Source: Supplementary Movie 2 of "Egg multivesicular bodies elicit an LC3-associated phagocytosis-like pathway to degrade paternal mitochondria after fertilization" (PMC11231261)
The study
The authors image early fertilized Drosophila melanogaster eggs to study what happens to the sperm's mitochondrion inside the egg, and test which egg proteins and vesicles are involved. The fly sperm flagellum is about 1.8 mm long and enters the egg whole; a single cylindrical mitochondrion (the mitochondrial derivative, MD) runs along its entire length.

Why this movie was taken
To follow Rubicon, a subunit of a class III PI3-kinase complex, together with the MD in a living egg. The mother supplies Rubicon-eGFP (green; UASz-rubicon-eGFP transgene); the father's sperm carry tdTomato targeted to the mitochondrion (magenta, MD). Live spinning-disc confocal time-lapse of the anterior region of one egg, anterior at top; the dashed line appears to trace the egg's outline. Large left panel: merge; upper right: Rubicon; lower right: MD. Eggs were collected 0-15 min after laying. The printed clock (hh:mm:ss) runs from 0:00:00 to 0:45:47, with about 41 distinct frames, so roughly 1 min apart. Scale bar 10 µm.

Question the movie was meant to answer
Where is Rubicon in the egg relative to the sperm MD, and how do the two signals behave over time?

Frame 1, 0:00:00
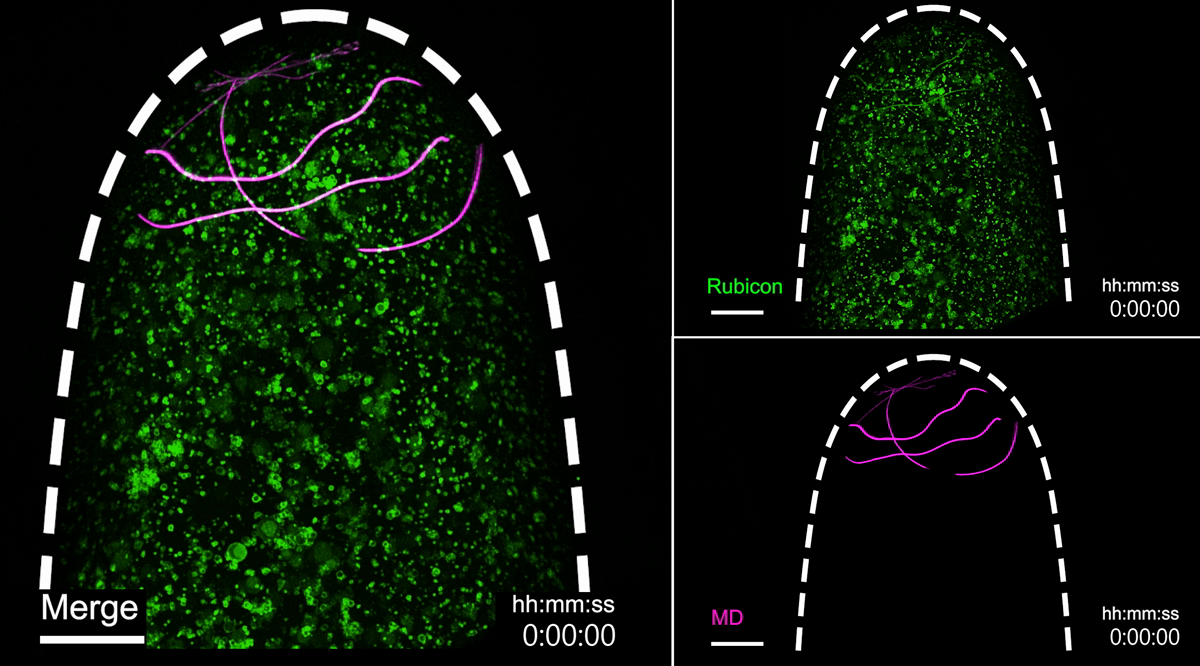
A newly fertilized fly egg is handling a foreign organelle: the father's mitochondrial derivative (MD), carried in along the whole coiled flagellum. Mitochondria are normally inherited from the mother, so the egg disables this one. Earlier work in flies found that paternal mitochondria become ubiquitinated, are surrounded by vesicles resembling multivesicular bodies and are degraded through autophagy-related machinery (reviewed in PMC10990420). In fly glia, Rubicon works with the Vps34 PI3-kinase complex on phagosomes that digest axon debris, the pathway called LC3-associated phagocytosis (PMC10227080), although one mouse study found Rubicon dispensable for it (PMC9057630). The movie asks whether maternal Rubicon reaches the MD, and what follows.

At this point the MD is still structurally intact. Its tdTomato signal forms smooth, unbroken curves near the anterior pole; their ends are probably where the coil leaves the imaged volume. Thinner, dimmer strands at the extreme tip could be another part of the flagellum, or early fraying.

Rubicon is on vesicles throughout the cytoplasm, many of them ring-shaped, as expected for a protein on a limiting membrane, and some clustered. It also already lines part of the flagellum: in its own channel, thin lines follow both wavy strands. The outer piece of the loop has nearly as bright an MD but only about a third as much Rubicon signal, so tdTomato bleed-through cannot explain the lines on the wavy strands. Recruitment therefore probably began before filming, and unevenly along the flagellum.

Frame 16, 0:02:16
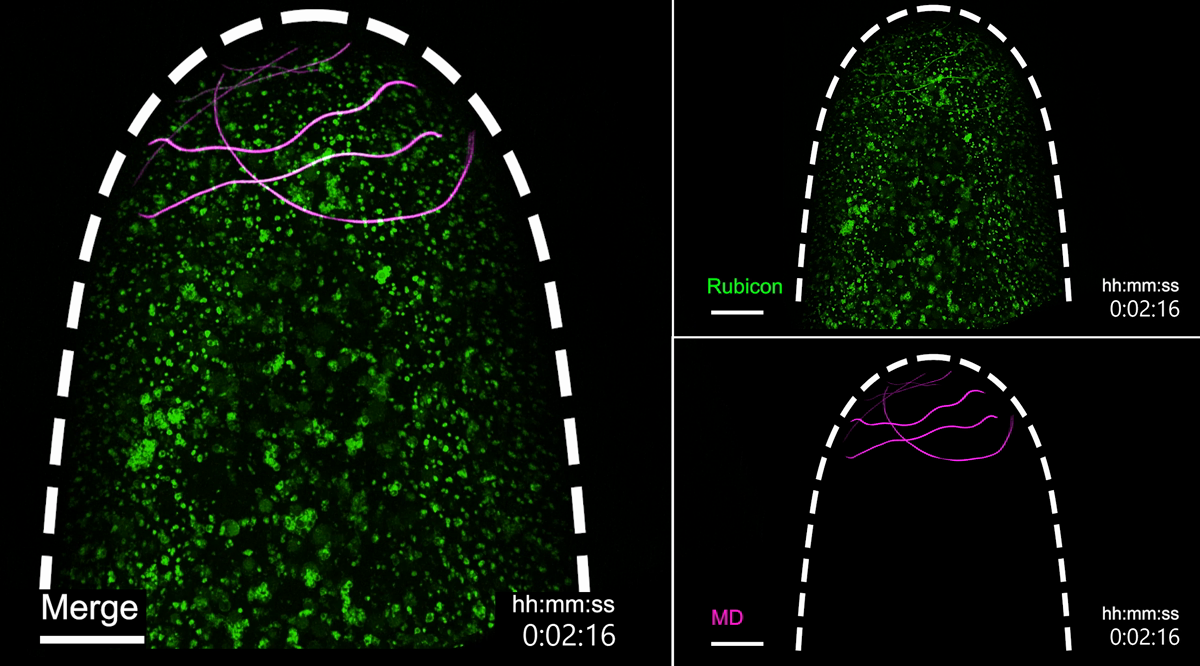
The egg's cytoplasm is shifting the paternal flagellum while its MD remains structurally intact. Two MD segments that ended separately at 0:00:00 now join in one smooth loop. Mitochondrial fusion is an unlikely explanation; the connecting stretch probably moved into the imaged volume, which supports the earlier reading of those ends. Vesicles in the core move about 2 µm and those on the flanks about 3 µm toward the anterior pole, and the loop and the left part of the wavy strand above it shift 2-3 µm the same way. The bends have partly straightened, probably because this slow flow pulls on a flexible flagellum. The dim strands at the tip have separated into smooth curves, which fits other turns of the coil better than fraying.

Rubicon still lines both wavy strands, and the loop is gaining it: its Rubicon signal has risen by more than half while its MD dimmed by about a tenth. Signals that change in opposite directions cannot be bleed-through, so this is early recruitment. The loop remains the least coated of the three lengths. Most Rubicon is still on dispersed vesicles and clusters, one large cluster staying near the left cortex.

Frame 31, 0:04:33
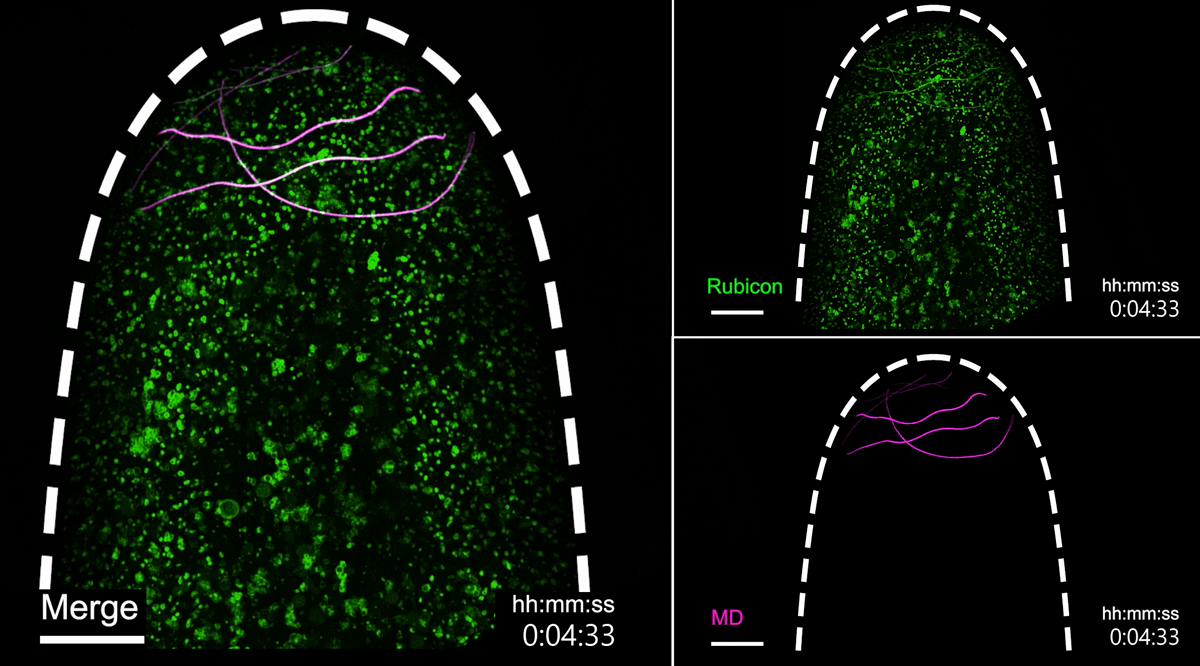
Rubicon is accumulating on the paternal flagellum. Its lines, already present on both wavy strands, have strengthened by about a quarter, and the loop's line by about half, so the loop now carries roughly as much Rubicon as the upper strand. Over the same interval the MD dims by about a tenth on the lower strand and loop, which again rules out tdTomato bleed-through and explains part of the whitening in the merge. The lines look finer and smoother than a row of docked ring-shaped vesicles. Rubicon could therefore be binding membrane that closely wraps the flagellum, perhaps formed from vesicles that have flattened or fused there, but this resolution cannot show that.

The MD remains unbroken, so recruitment comes before visible fragmentation. Most Rubicon is still on dispersed vesicles, and several deeper clusters have drifted together about 1 µm toward the anterior pole, with the flanks moving 1-2 µm. That suggests bulk cytoplasmic movement rather than vesicles homing individually to the MD.

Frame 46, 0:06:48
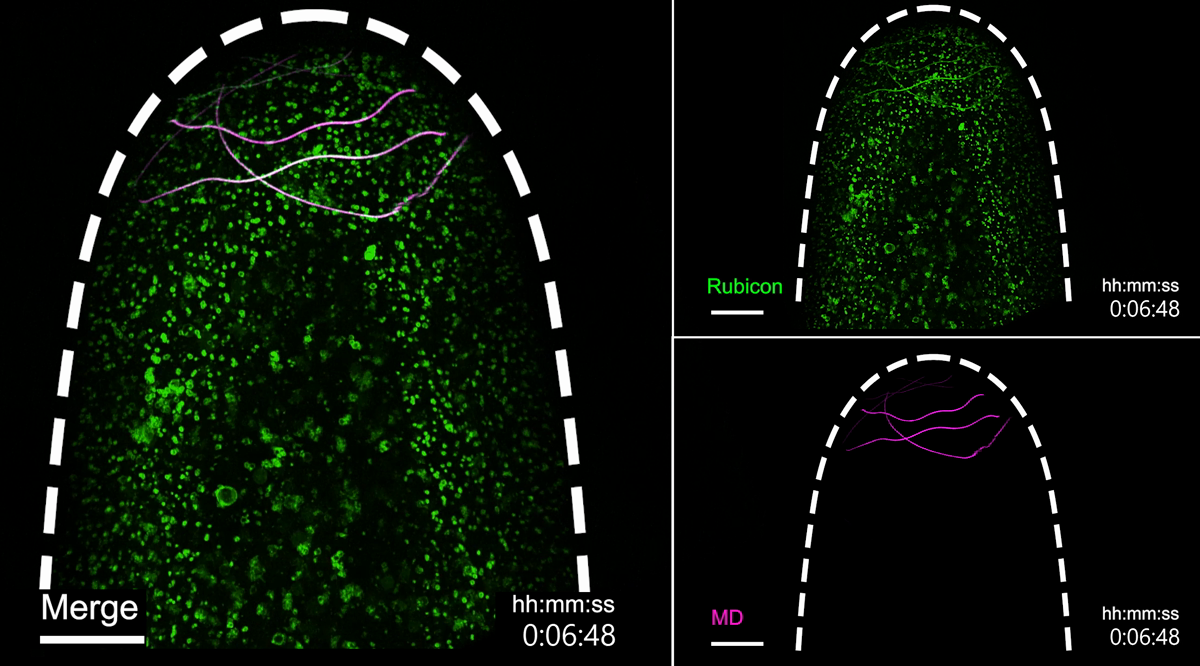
Rubicon keeps accumulating on some lengths of the flagellum and not on others. The lower wavy strand gains about another tenth, is nearly white along much of its length in the merge and forms the clearest line in the Rubicon channel; the loop gains about a fifth. The upper strand holds only the thin coat it had at the start. Recruitment therefore proceeds at different rates along the same flagellum. The MD dims by 10-20% on all three lengths, so bleaching or early MD loss may also contribute to the paler look.

The loop has also changed shape: its right side has gone from a smooth arc to a sharp bend and a straighter, slightly jagged stretch. Local cytoplasmic forces may be buckling the flagellum; movement during acquisition could also make it look jagged. The MD still looks continuous, so this is not evidence of fragmentation.

Deeper in the egg, vesicle clusters and a large Rubicon-ringed compartment drift 1-2 µm toward the anterior pole together, again as expected for bulk flow. The central core has lost about a third of its Rubicon vesicles since the start while the flanks have kept theirs, so the cytoplasm is starting to sort into a sparse core and a vesicle-rich rim.

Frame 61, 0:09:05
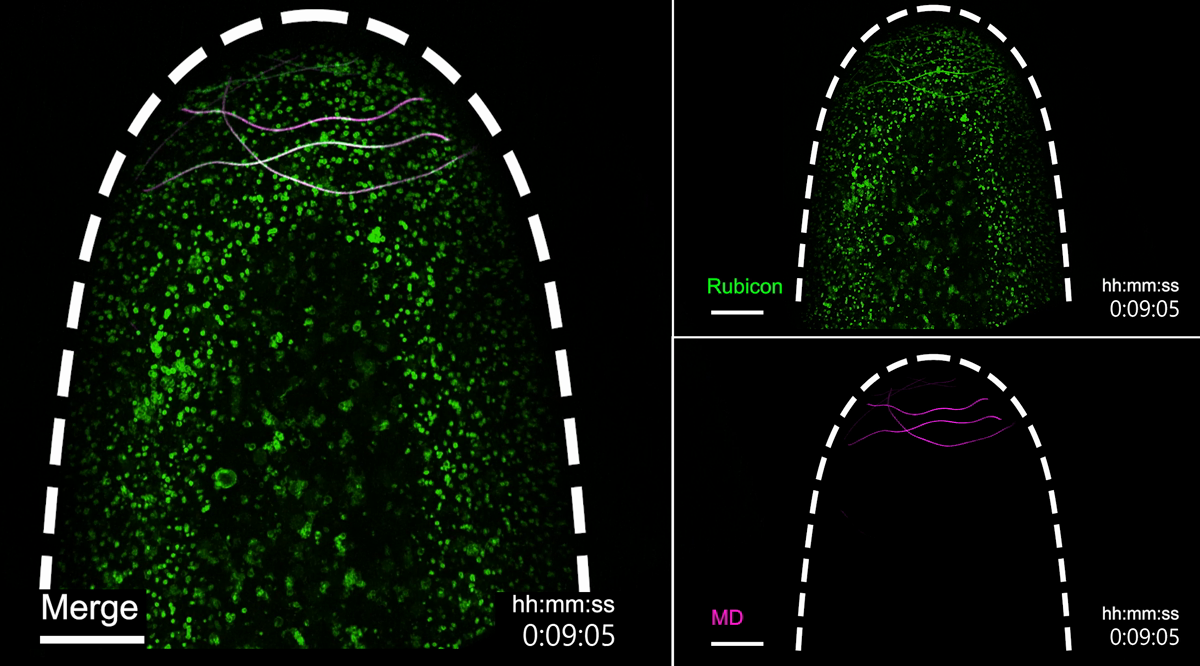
Rubicon marks nearly all of the flagellum in view, and it travels with it. The loop has moved about 2 µm toward the anterior pole and the wavy strands have flattened, yet the Rubicon lines follow each new path, which argues that Rubicon is held on the flagellum or a membrane around it. The lower strand's line strengthens by about another tenth, while the lines on the loop and upper strand hold steady.

The MD signal falls by about a fifth to a quarter in this interval and is now only slightly more than half its starting level on all three lengths. Much of the loop's whitening therefore comes from a dimmer MD rather than more Rubicon. Bleaching, early loss of MD content or a depth change could each dim the MD; a depth change fits least well, because Rubicon on the same lengths did not fall.

The loop is a smooth arc again, so the jagged bend at 0:06:48 was probably movement during acquisition or a brief buckle, not damage. The MD remains unbroken. Deep clusters, the flanks and the large ring again drifted anteriorly, by about 1.5-2.5 µm, so bulk flow is probably carrying vesicles and flagellum together.

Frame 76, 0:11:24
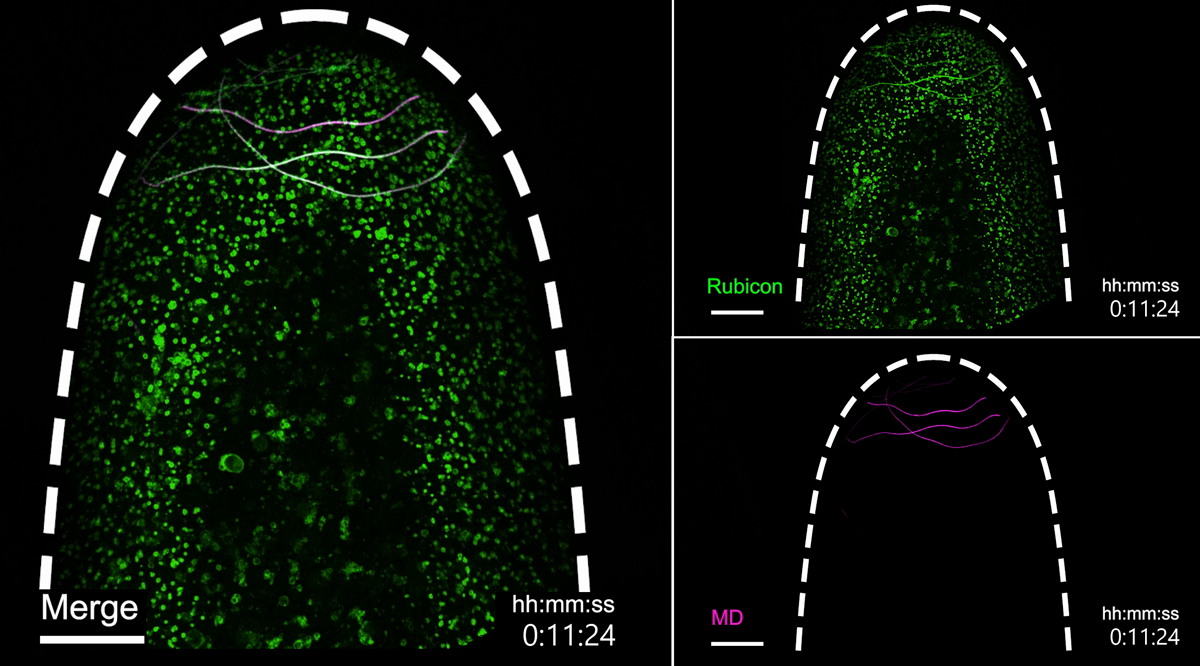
The flagellum keeps its Rubicon coat, and the balance of signals is shifting toward Rubicon on some stretches. The lower wavy strand and the loop have lost most of their remaining MD tint and look pale to slightly Rubicon-dominated: Rubicon rises by roughly a tenth to a fifth there while their MD dims by a similar amount. This fits continued recruitment, though tdTomato bleaching would push the merge the same way. The upper strand looks mostly MD in the merge, but its own thin Rubicon line is still there, so it is weakly coated rather than bare.

The MD remains continuous. The loop's right end now curves up toward the pole, and the lower strand's left end turns back in a small hook. Both are probably turns of the coil entering the imaged volume.

The large Rubicon-ringed compartment moved about 1.5 µm anteriorly, but the loop did not follow and even slipped slightly back. Flow therefore differs between the deep cytoplasm and the anterior cap, so one shared drift no longer explains both. The central core has thinned further, to about half its starting density of Rubicon vesicles, while the flanks stay full; flow or yolk may be displacing them.

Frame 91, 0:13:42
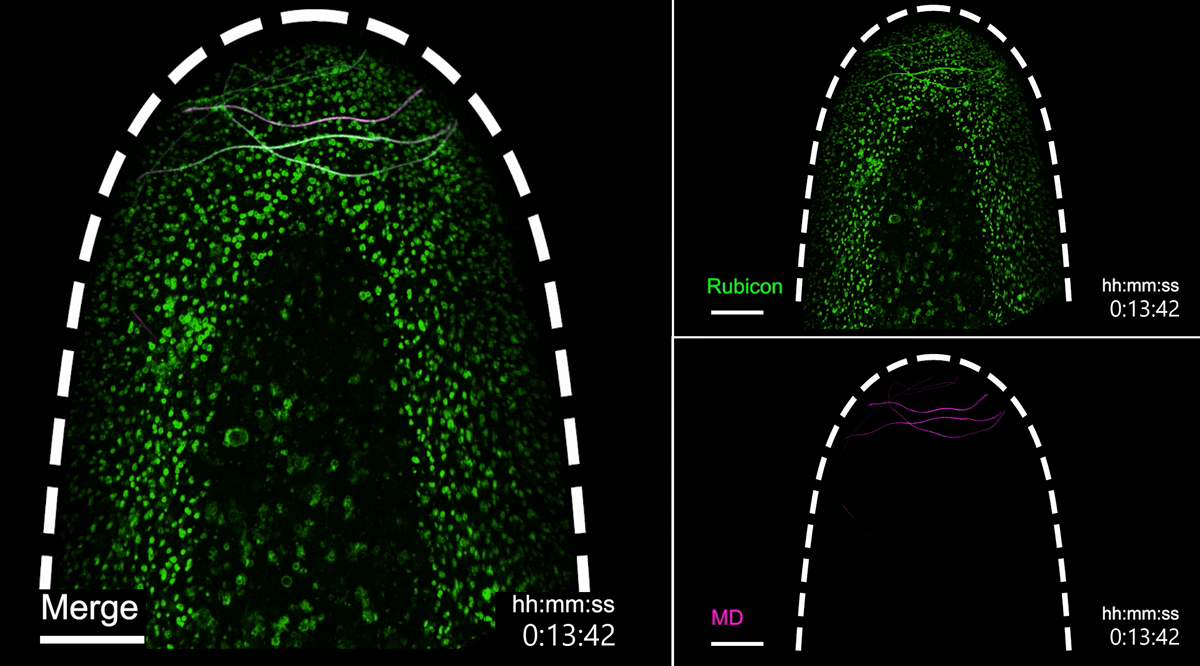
Rubicon now outweighs the MD signal on parts of the flagellum, mainly because the MD is fading inside a steady coat. Most of the lower wavy strand and the loop has passed from white to Rubicon-tinted, yet their Rubicon signal is nearly unchanged over this interval while their MD falls by about a quarter. The MD still looks unbroken. A fall in the MD alone argues against a simple depth change and leaves bleaching or loss of MD content. The tip strands show clearer Rubicon lines. The upper strand keeps more MD tint, which fits an uneven coat along one flagellum.

The loop moved about 2 µm anteriorly and the large Rubicon-ringed compartment about 2.5 µm, so the divergence at 0:11:24 was brief. The flanks moved even further, about 3.5-5 µm, and their vesicles look elongated along the egg's long axis, probably smeared by flow during acquisition.

A short MD stretch, barely visible before, now shows beside the left cluster with no obvious Rubicon. It is probably a distant part of the flagellum entering the imaged volume, although a detached fragment cannot be excluded.

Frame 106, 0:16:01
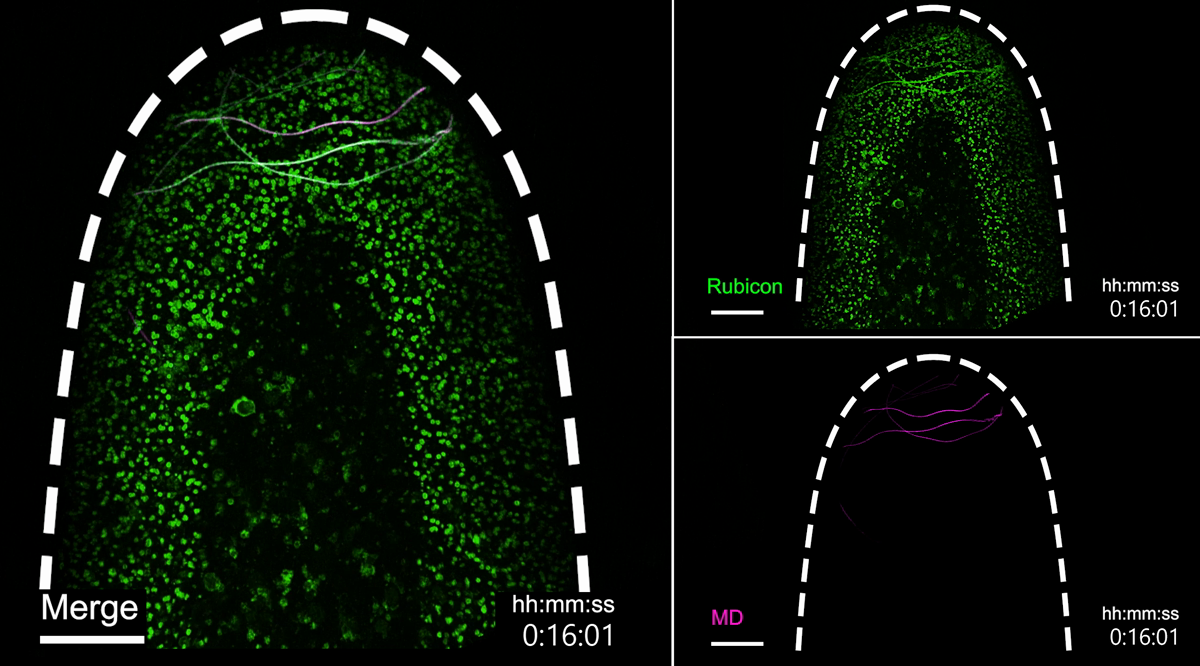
Rubicon rises again on the flagellum. The loop gains about a third and the lower wavy strand about a tenth, while their MD signal hardly changes, so this step is recruitment rather than a relative shift caused by a fading MD. The upper strand gains less and still keeps MD tint, especially toward its right end, so different lengths of one flagellum remain at different stages. The MD is still continuous. A slightly jagged patch where strand and loop meet on the right is probably movement or overlapping turns.

Flow again differs between the deep cytoplasm and the cap: the large Rubicon-ringed compartment in the core moved about 3 µm anteriorly, while the loop slipped back nearly 1 µm and the lower strand's left end shifted posteriorly and outward. The inner flanks seem to move forward with the core, so no returning stream is visible; the deep cytoplasm is more likely pressing against a cap that does not advance with it. Flanking vesicles have changed from elongated to round rings, supporting flow smear at 0:13:42 rather than a real shape change.

The short MD stretch near the left cluster persists, still without obvious Rubicon. It hardly moved as the looser cluster drifted anteriorly, and remains probably a distant part of the coil.

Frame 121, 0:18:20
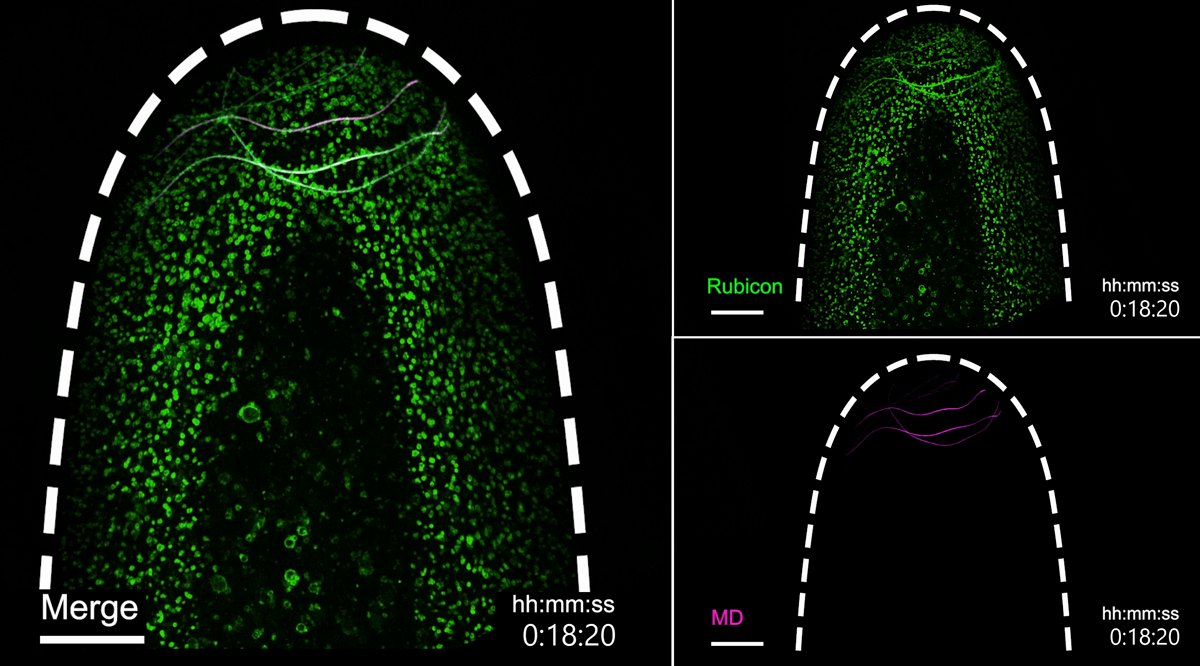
The anterior cytoplasm shows almost no net movement, and the flagellum keeps its Rubicon coat through the lull. The large Rubicon-ringed compartment, which rose about 3 µm in the last interval, now slips back roughly 0.5 µm, as does the bottom of the loop, while neighbouring vesicle clusters hardly move. Some right-flank vesicles are again drawn out along the egg's axis, so faster motion between samples that cancels out cannot be excluded.

The flagellum still bends locally. The lower wavy strand humps upward on the left and dips in the middle, bringing it close alongside the loop, and its Rubicon line follows the new path. Rubicon strengthens modestly on the loop and the upper strand without a matching rise in the MD, so recruitment may be advancing there. The left part of the upper strand is the paler one, while its right part lags.

The MD remains unbroken; the jagged right-hand junction is smooth again, arguing against damage. The short MD stretch by the left cluster has disappeared. Having never shown clear Rubicon, it more likely left the imaged volume than was degraded.

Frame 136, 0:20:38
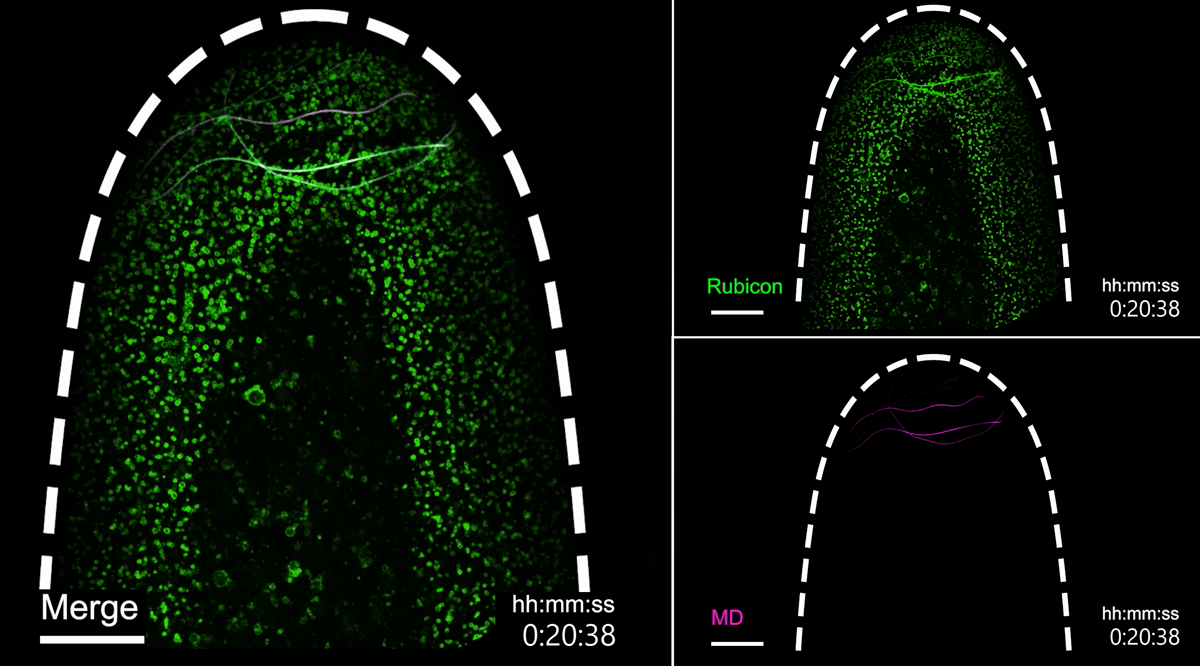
The deep cytoplasm is moving forward again, and the flagellum straightens while keeping its Rubicon coat. The large Rubicon-ringed compartment rises about 1.5 µm anteriorly and the vesicles just beside the core about 2 µm, while the right ends of the upper and lower strands shift a little over 1 µm posteriorly and the bottom of the loop barely moves. Because core and inner flanks advance together, a return stream along the sides is not seen; the strand ends more likely drop because a bent flagellum relaxes in a cap that moves little.

Rubicon follows the lower strand's straighter path as a strong, continuous line and still marks the loop, while the upper strand keeps more MD tint, so the uneven coating persists. The MD remains unbroken in these strands. The extreme-tip strands have faded in both channels, so they are more likely leaving the imaged volume than losing MD alone.

The large cluster near the left cortex has loosened into more separate, round vesicles. It is therefore probably a loose assembly reshaped by flow rather than a fused compartment.

